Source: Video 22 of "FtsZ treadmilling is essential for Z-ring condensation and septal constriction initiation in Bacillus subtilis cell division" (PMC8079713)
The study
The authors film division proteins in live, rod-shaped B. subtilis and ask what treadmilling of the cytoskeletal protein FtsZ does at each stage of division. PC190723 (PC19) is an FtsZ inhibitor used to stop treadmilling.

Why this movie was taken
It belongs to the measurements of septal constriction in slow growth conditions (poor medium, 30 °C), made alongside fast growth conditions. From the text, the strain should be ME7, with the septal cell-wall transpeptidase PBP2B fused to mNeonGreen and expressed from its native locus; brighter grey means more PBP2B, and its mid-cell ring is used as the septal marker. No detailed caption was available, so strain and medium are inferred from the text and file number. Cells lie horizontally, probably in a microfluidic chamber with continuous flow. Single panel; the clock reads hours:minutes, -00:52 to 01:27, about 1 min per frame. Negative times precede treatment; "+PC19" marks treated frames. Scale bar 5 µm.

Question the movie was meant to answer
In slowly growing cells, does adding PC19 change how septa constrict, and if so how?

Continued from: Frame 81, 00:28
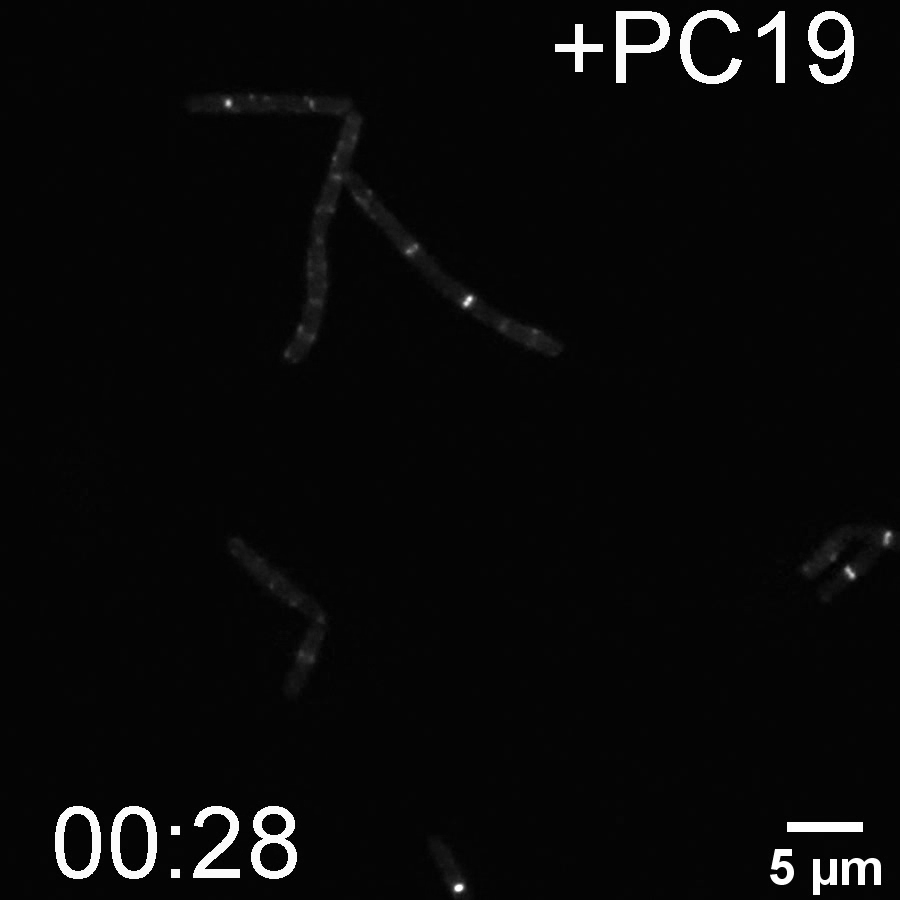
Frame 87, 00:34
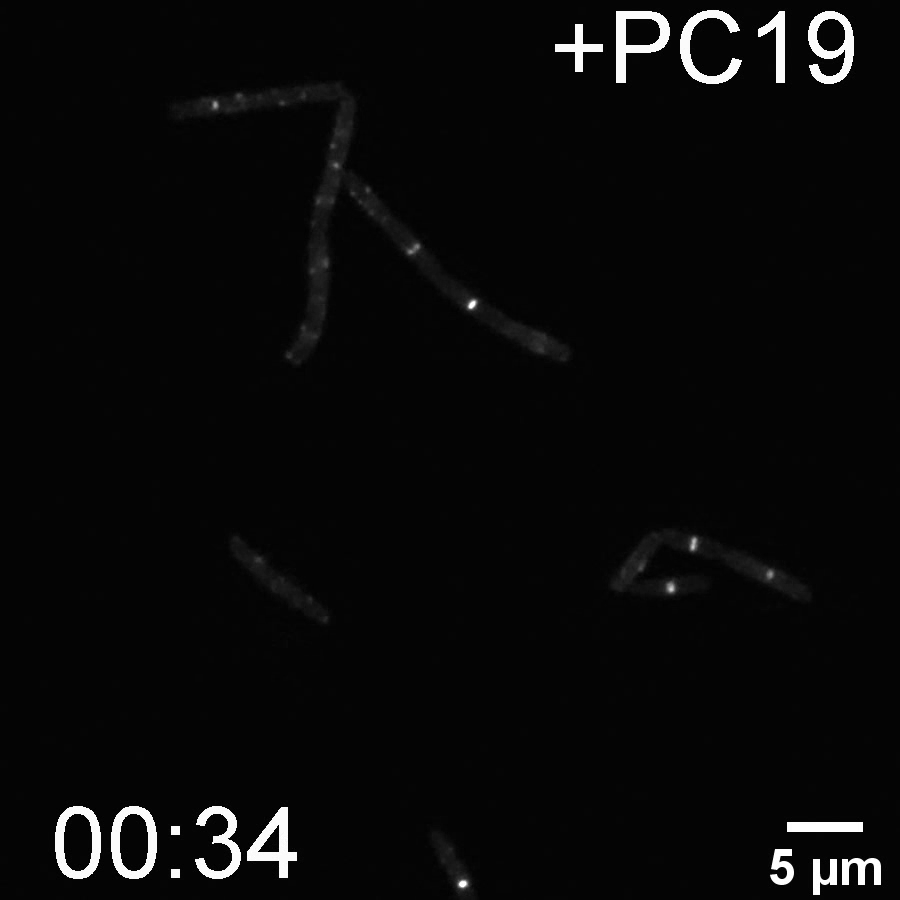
PC19-treated daughters can separate after their septum closes. The shorter half of the hinged cell is gone from its joint by 00:30, while the longer half stays in place with a clean, rounded end and unchanged PBP2B haze. That end looks like a sealed pole rather than a burst cell, so hydrolases probably cut the last shared wall, perhaps with help from flow. A short cell carrying an intense septum lies against it only at 00:29 and again at 00:32 to 00:33. It is probably a loose neighbour, so its bright dot is not evidence of new ring assembly.

Constriction still runs without treadmilling. In the two-ring chain the outer bar rounds into a compact dot, while the inner ring stays a short pair of spots, lagging behind. The bent chain's free-end dot fades to a weak spot, supporting release of PBP2B, yet its arms form no tight new band. The right-edge chain, still folded at its joint, moves further into the field and shows three compact septa. The one in its end cell is the ring that stood near full width when PC19 arrived and is now about 0.3 µm across. The next one appeared as paired spots at the field's edge before the drug and is now a short bar. Both are young rings that have narrowed with treadmilling blocked; the third has no visible history.

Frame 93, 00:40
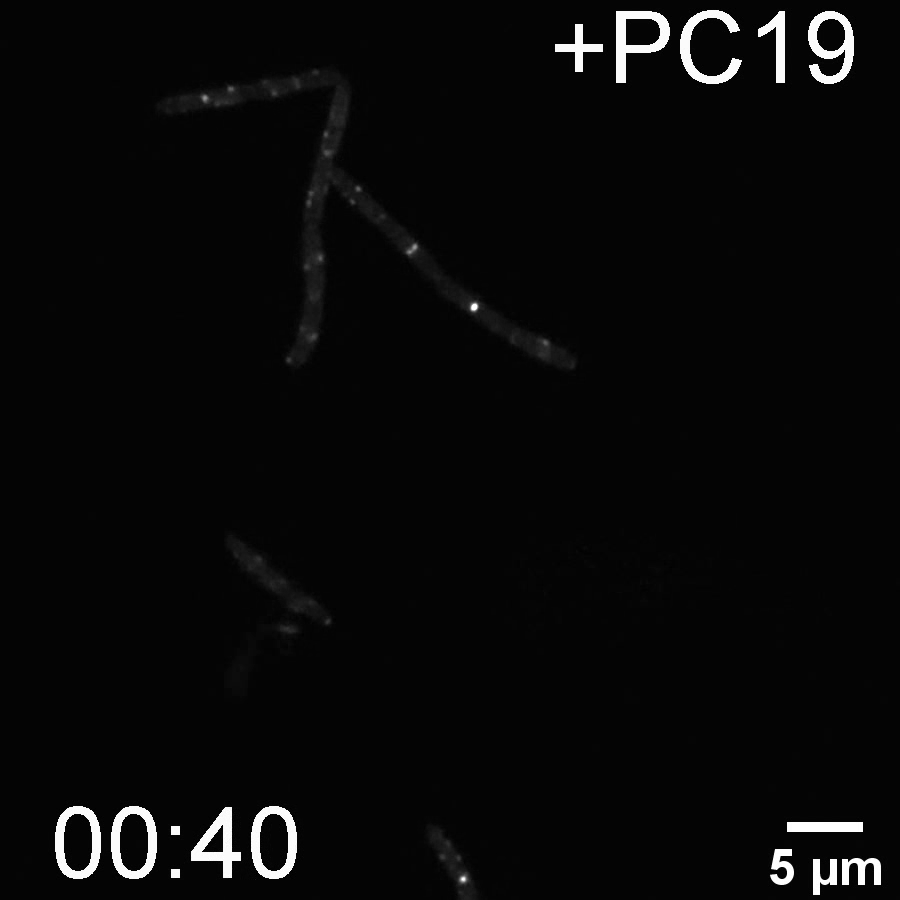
PC19-treated cells keep closing and clearing established septa. In the cell at the lower edge of the field, the PBP2B ring was a full-width pair of spots at about -00:20, passed through a bar as the drug arrived and became a compact dot by about 00:24. That dot now weakens steadily from about 00:36. As it does, the daughter within the field gathers two spots facing each other across its middle, with weaker spots beside them: PBP2B reaches the next division site, but in a loose group rather than a tight ring.

The two-ring chain's outer ring shrinks to a rounder, still intense dot. Its inner ring stays a dimmer, short pair of spots, still about 0.65 µm across, so it hardly advances. Their spacing grows about 4-5%, so the chain is still elongating while that ring lags.

The bent chain and the remaining half of the hinged cell gain no new band, as expected if frozen FtsZ cannot condense.

Before leaving the field, the right-edge chain bends between its bright septa rather than at them, supporting the idea that finished, PBP2B-depleted septa become the flexible joints. The bright band beside the remaining hinged-cell half at 00:39 belongs to a passing cell, not to a new ring.

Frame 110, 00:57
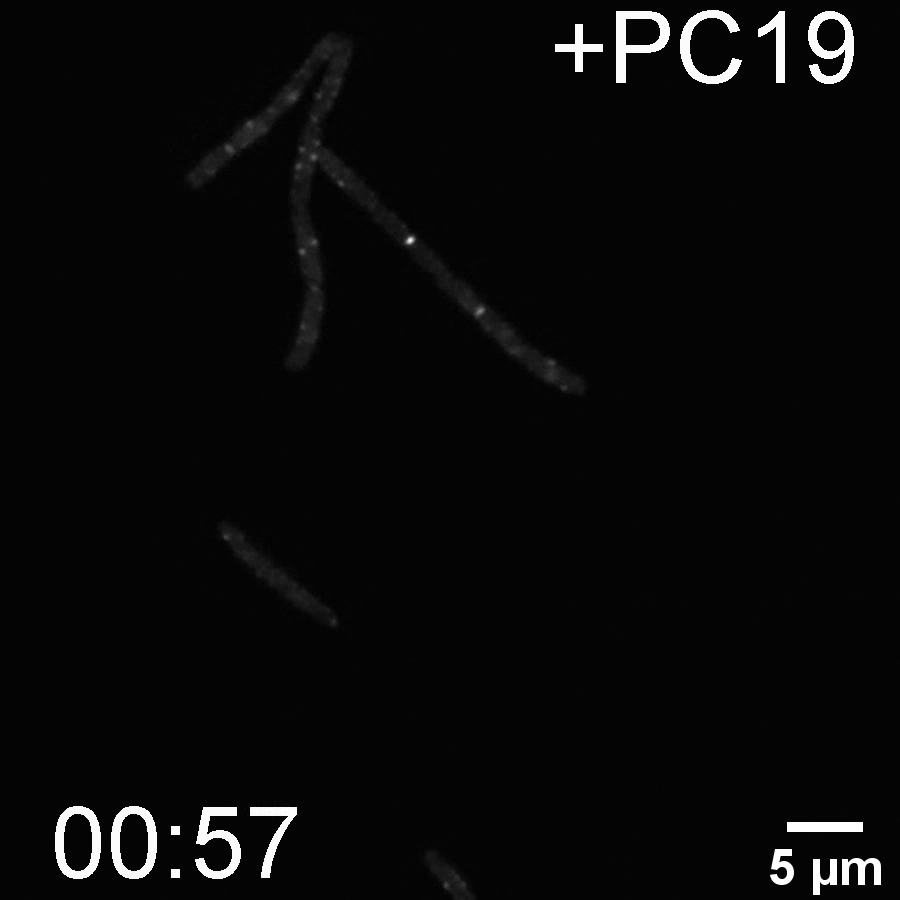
The lagging septum in the two-ring chain resumes narrowing under PC19. Its inner ring had paused at about 0.65 µm from roughly 00:24 to 00:40; it now closes to about 0.3 µm by 00:52 and becomes a small, bright PBP2B dot. During this run its diameter falls at roughly 25 nm per minute, within the range of untreated rings here, so the delay came from the pause rather than from uniformly slow closure. Closure without treadmilling fits a septum now driven by cell-wall synthesis, although one ring cannot show why it paused.

The outer septum keeps its intense dot until about 00:47, dims by 00:51 and is a weak remnant by 00:57, probably releasing PBP2B after closure.

In the lower-edge cell, the old dot is gone by about 00:51, yet its daughter's facing spots stay at full cell width and loosely grouped to 00:57. An untreated ring would probably have tightened in that time, so recruitment continues while condensation and constriction fail to follow.

Growth continues: the two septa of the two-ring chain move about 17% farther apart, and the remaining hinged-cell half lengthens by a similar fraction with only diffuse signal and faint spots. The bent chain folds more sharply at its existing bend, but its arms still form no tight band.

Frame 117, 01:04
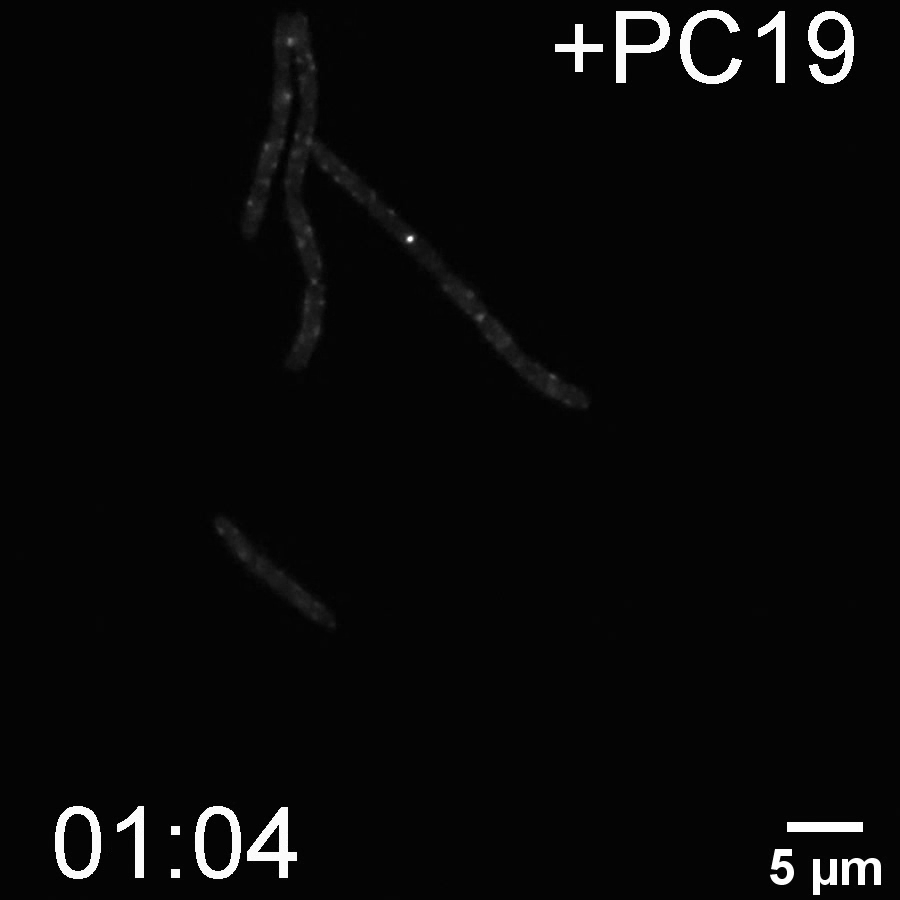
PC19-treated cells finish clearing one established septum while the last remaining one holds its division machinery. In the two-ring chain, the outer septum's weak PBP2B remnant is still distinct at 01:00, then shrinks to a spot scarcely brighter than those along the cell body by 01:04. The inner septum stays a compact, intense dot throughout, so it has either not sealed or not yet begun disassembly. Their spacing grows by about 5% in 7 min, so cell elongation continues without treadmilling.

Enzyme from the outer site forms no new ring. PBP2B spots in the bent chain stay weak, and those in the remaining hinged-cell half come and go, without gathering into a tight band, as expected if frozen FtsZ cannot condense.

The bent chain's left arm swings in, mainly after 01:00, until it lies almost parallel to the other. So tight a fold suggests a sealed septum acting as a joint, probably pushed by flow or growth.

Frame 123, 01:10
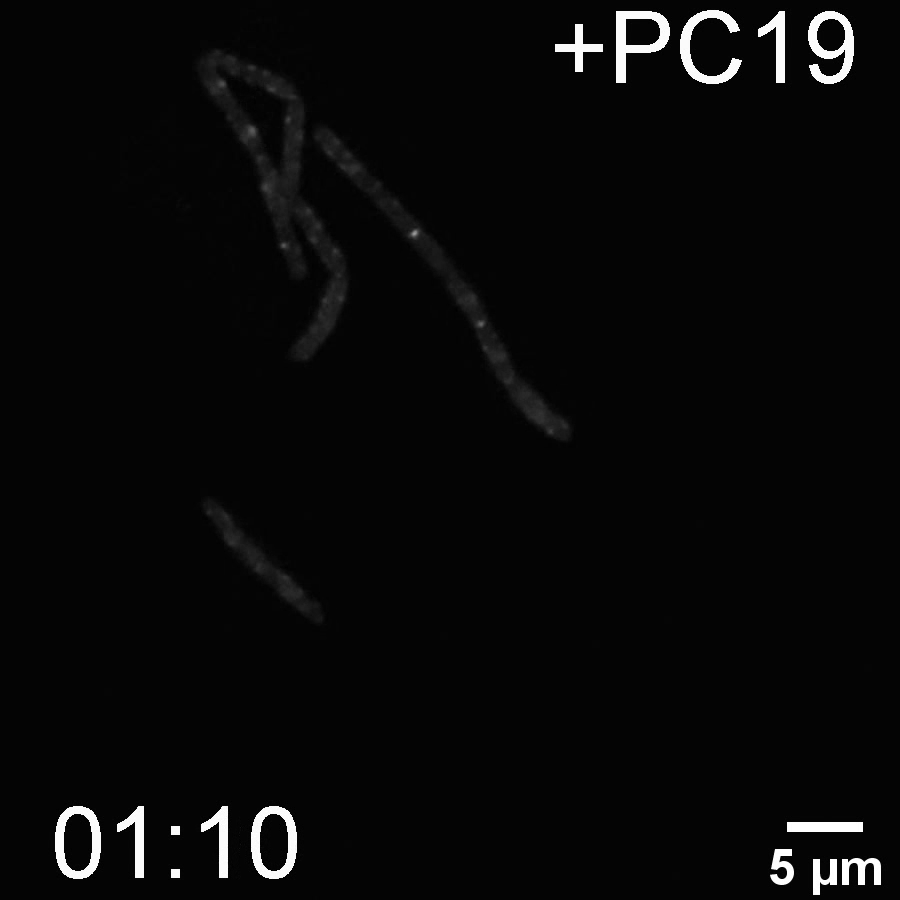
The last established septum under PC19 begins to let go of its division machinery. In the two-ring chain, the inner PBP2B dot is compact and intense to about 01:05, weakens gradually from 01:06 and has lost nearly half its brightness by 01:10. Defocus is unlikely to explain all of this, since the outer remnant hardly changes, although the chain shifts in the last minute. If dimming continues, this septum will have narrowed and released its enzyme without treadmilling, like the others. It stayed a dot under 0.4 µm for about 20 min before fading, whereas untreated septa here passed from that size to release in about 6-9 min. The final step is therefore prolonged, either because the last closure is slow or because the machinery stays after sealing. The outer remnant lingers as a weak spot, so its clearance is not complete.

The bent chain opens into several straight segments with sharp corners between them, mainly after 01:09. These corners are probably sealed septa flexing under flow, while the segments stay stiff. They carry only weak spots, as does the remaining hinged-cell half, so new Z-rings still fail to condense.

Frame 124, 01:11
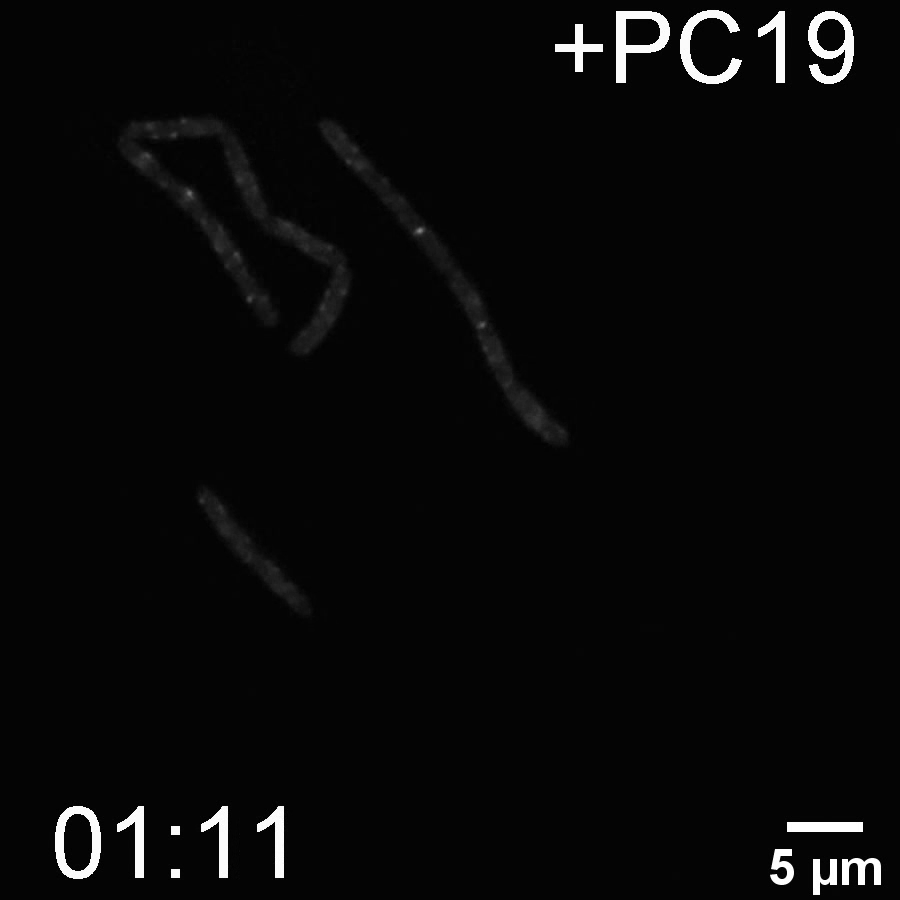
The bent chain's PC19-treated cells now show themselves as stiff rods joined at flexible septa. Its arms no longer overlap, and the right arm resolves into four nearly straight segments of similar length, roughly 6-7 µm, meeting at sharp corners. PBP2B is not enriched at these corners, as expected of septa that closed and released their enzyme. So large a rearrangement in one minute is too fast for growth, so flow probably swings the cells about their joints. The left arm stays nearly straight for about 16 µm. It may hold undivided cells, or septa that are not being bent. Its brightest PBP2B spot persists near a slight bend and could be a septal remnant.

The inner septum of the two-ring chain keeps a weakened but distinct dot, with no clear further loss, so its release is still incomplete. Scattered spots elsewhere form no new band, as before.

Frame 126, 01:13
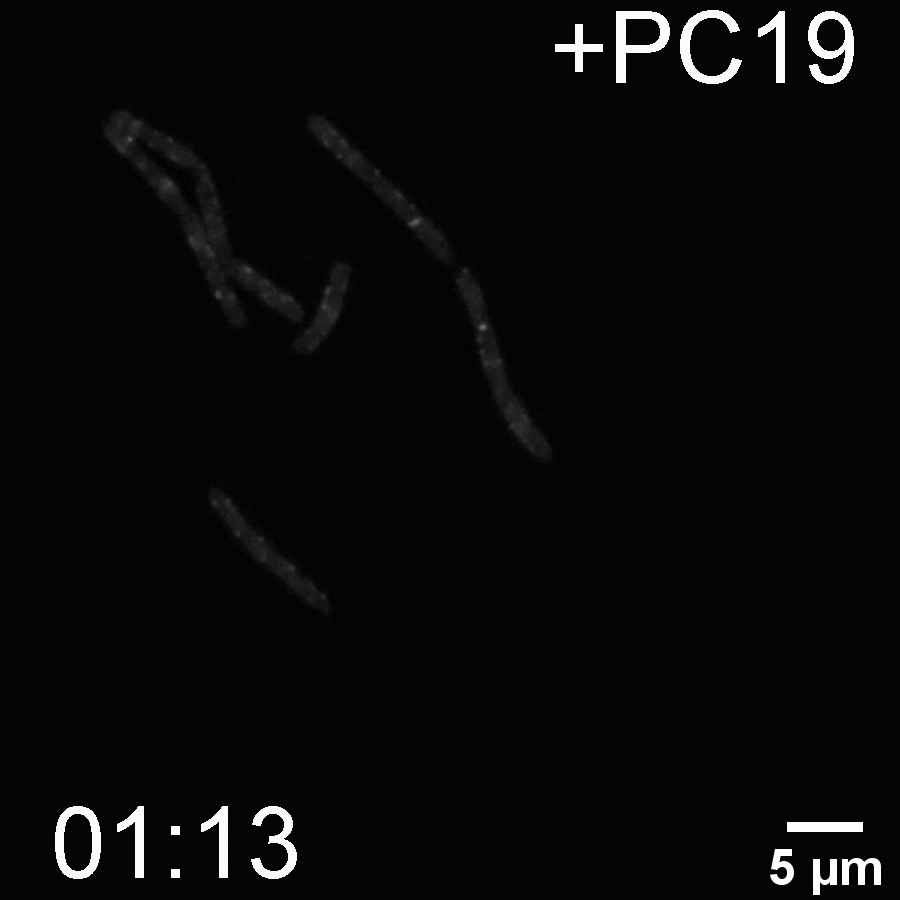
PC19-treated daughters separate at two old joints, so the last steps of cell separation can run without FtsZ treadmilling. In the bent chain, the end cell, about 6 µm long, stays attached at its sharp corner through 01:12. By 01:13 its sister has swung away and the corner is broken, while the end cell itself keeps its place. Both new ends look rounded and the cells keep their PBP2B haze, which argues against lysis. This supports reading that corner as a sealed septum. Autolysins probably thinned the shared wall gradually, and flow or bending finished the break.

The two-ring chain also parts, about midway between its two PBP2B sites and roughly 4 µm from each. That break carries no enriched PBP2B and probably marks an older septum between sister cells, each of which later built its own mid-cell ring.

The inner site keeps a short PBP2B bar and the outer a weak spot, so release at the inner septum is still incomplete. About 2 µm beyond the outer site, farther from the break, a faint PBP2B band crosses the cell; elsewhere spots form no ring.

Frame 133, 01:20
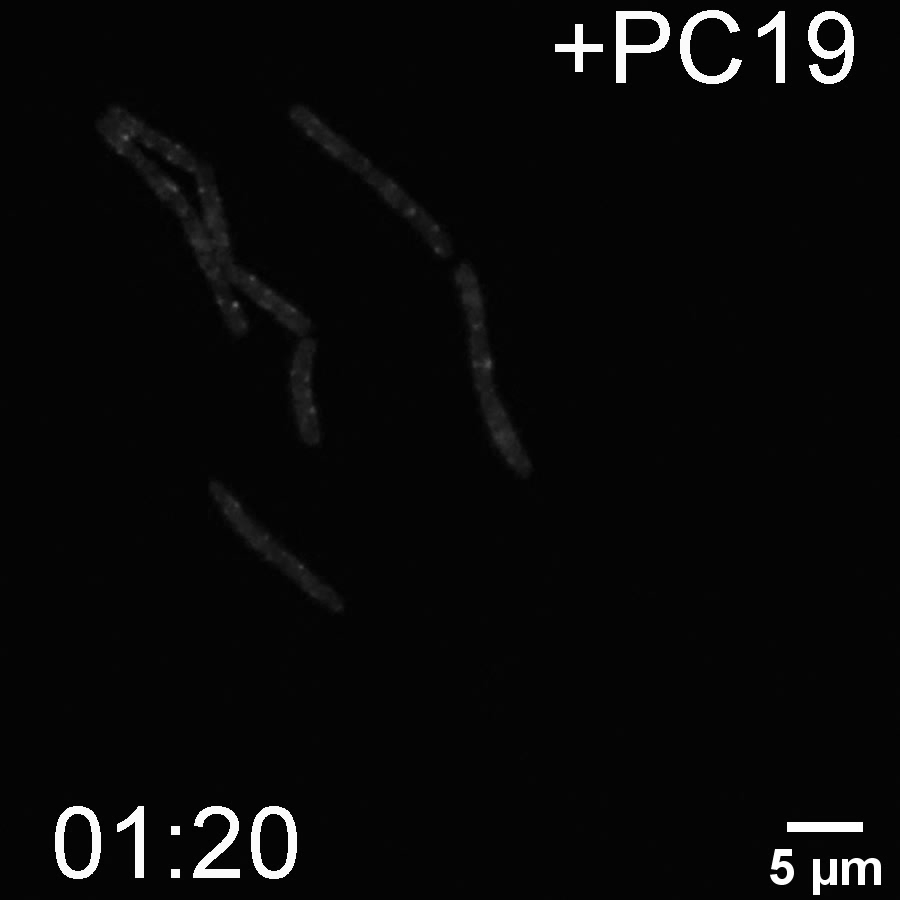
The last established septum under PC19 finishes releasing its division machinery. In the upper half of the two-ring chain, the inner site's PBP2B signal is still distinct at 01:15, then falls to the level of the body spots by 01:16 and stays near there. From its first dimming, loss took roughly 10 min, against two to four minutes in most untreated septa here, so disassembly is slower, as at the other septa that released under the drug.

The lower half still places a little PBP2B at a new site. A weak remnant marks its outer septum, about 4 µm from the broken end. About 2.5 µm farther along, a fainter band seen at 01:13 brightens into two spots at opposite cell edges. It lies roughly midway between that septum and the next older joint, where the new daughter's middle should be. It stays weak and at full width, so recruitment is not abolished, but the site shows no strong condensation.

The end cell of the bent chain swings through more than a right angle, mainly between 01:16 and 01:18. It turns about its former free pole, which now lies against its sister, while its old joint end swings free. The septal joint is therefore broken, and the contact is probably loose adhesion or crowding. Surviving cells and chain halves lengthen by roughly 5-8%, so growth continues.

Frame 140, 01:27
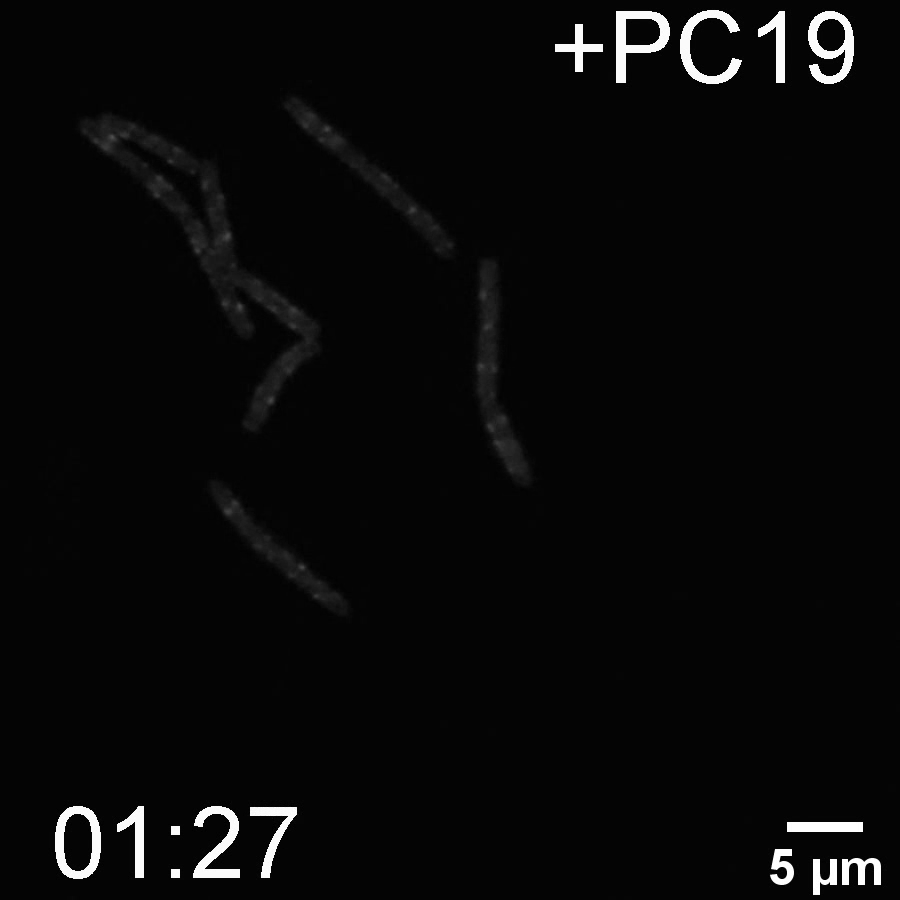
PC19-treated cells end the movie still growing, with division sites that recruit a little PBP2B but do not condense. The upper half of the former two-ring chain and the remaining hinged-cell half lengthen by roughly 4-7% in 7 min, yet their PBP2B stays in diffuse signal and weak spots. In the lower half, the band beyond the outer septal remnant persists as two faint spots at full cell width, fading a little by 01:27. It never gains the brightness of an established ring, probably because frozen FtsZ cannot condense into a tight Z-ring.

The lower half folds more sharply near its middle, mainly between 01:25 and 01:26. The fold lies well beyond both the outer remnant and this band, about 9 µm from the broken end, where the chain's older septum closed before the drug. That finished septum is probably the hinge. The gap between the chain's halves also widens to about 2.5 µm, confirming their separation. The bent chain's end cell swings again between 01:22 and 01:24 with its former free pole still against its sister.

Together, these cells show that established septa can close without treadmilling in slow growth, whereas tight new rings fail to form. Release of PBP2B was slow at every septum that finished under the drug, but the few rings followed cannot settle how much PC19 changes the constriction rate.

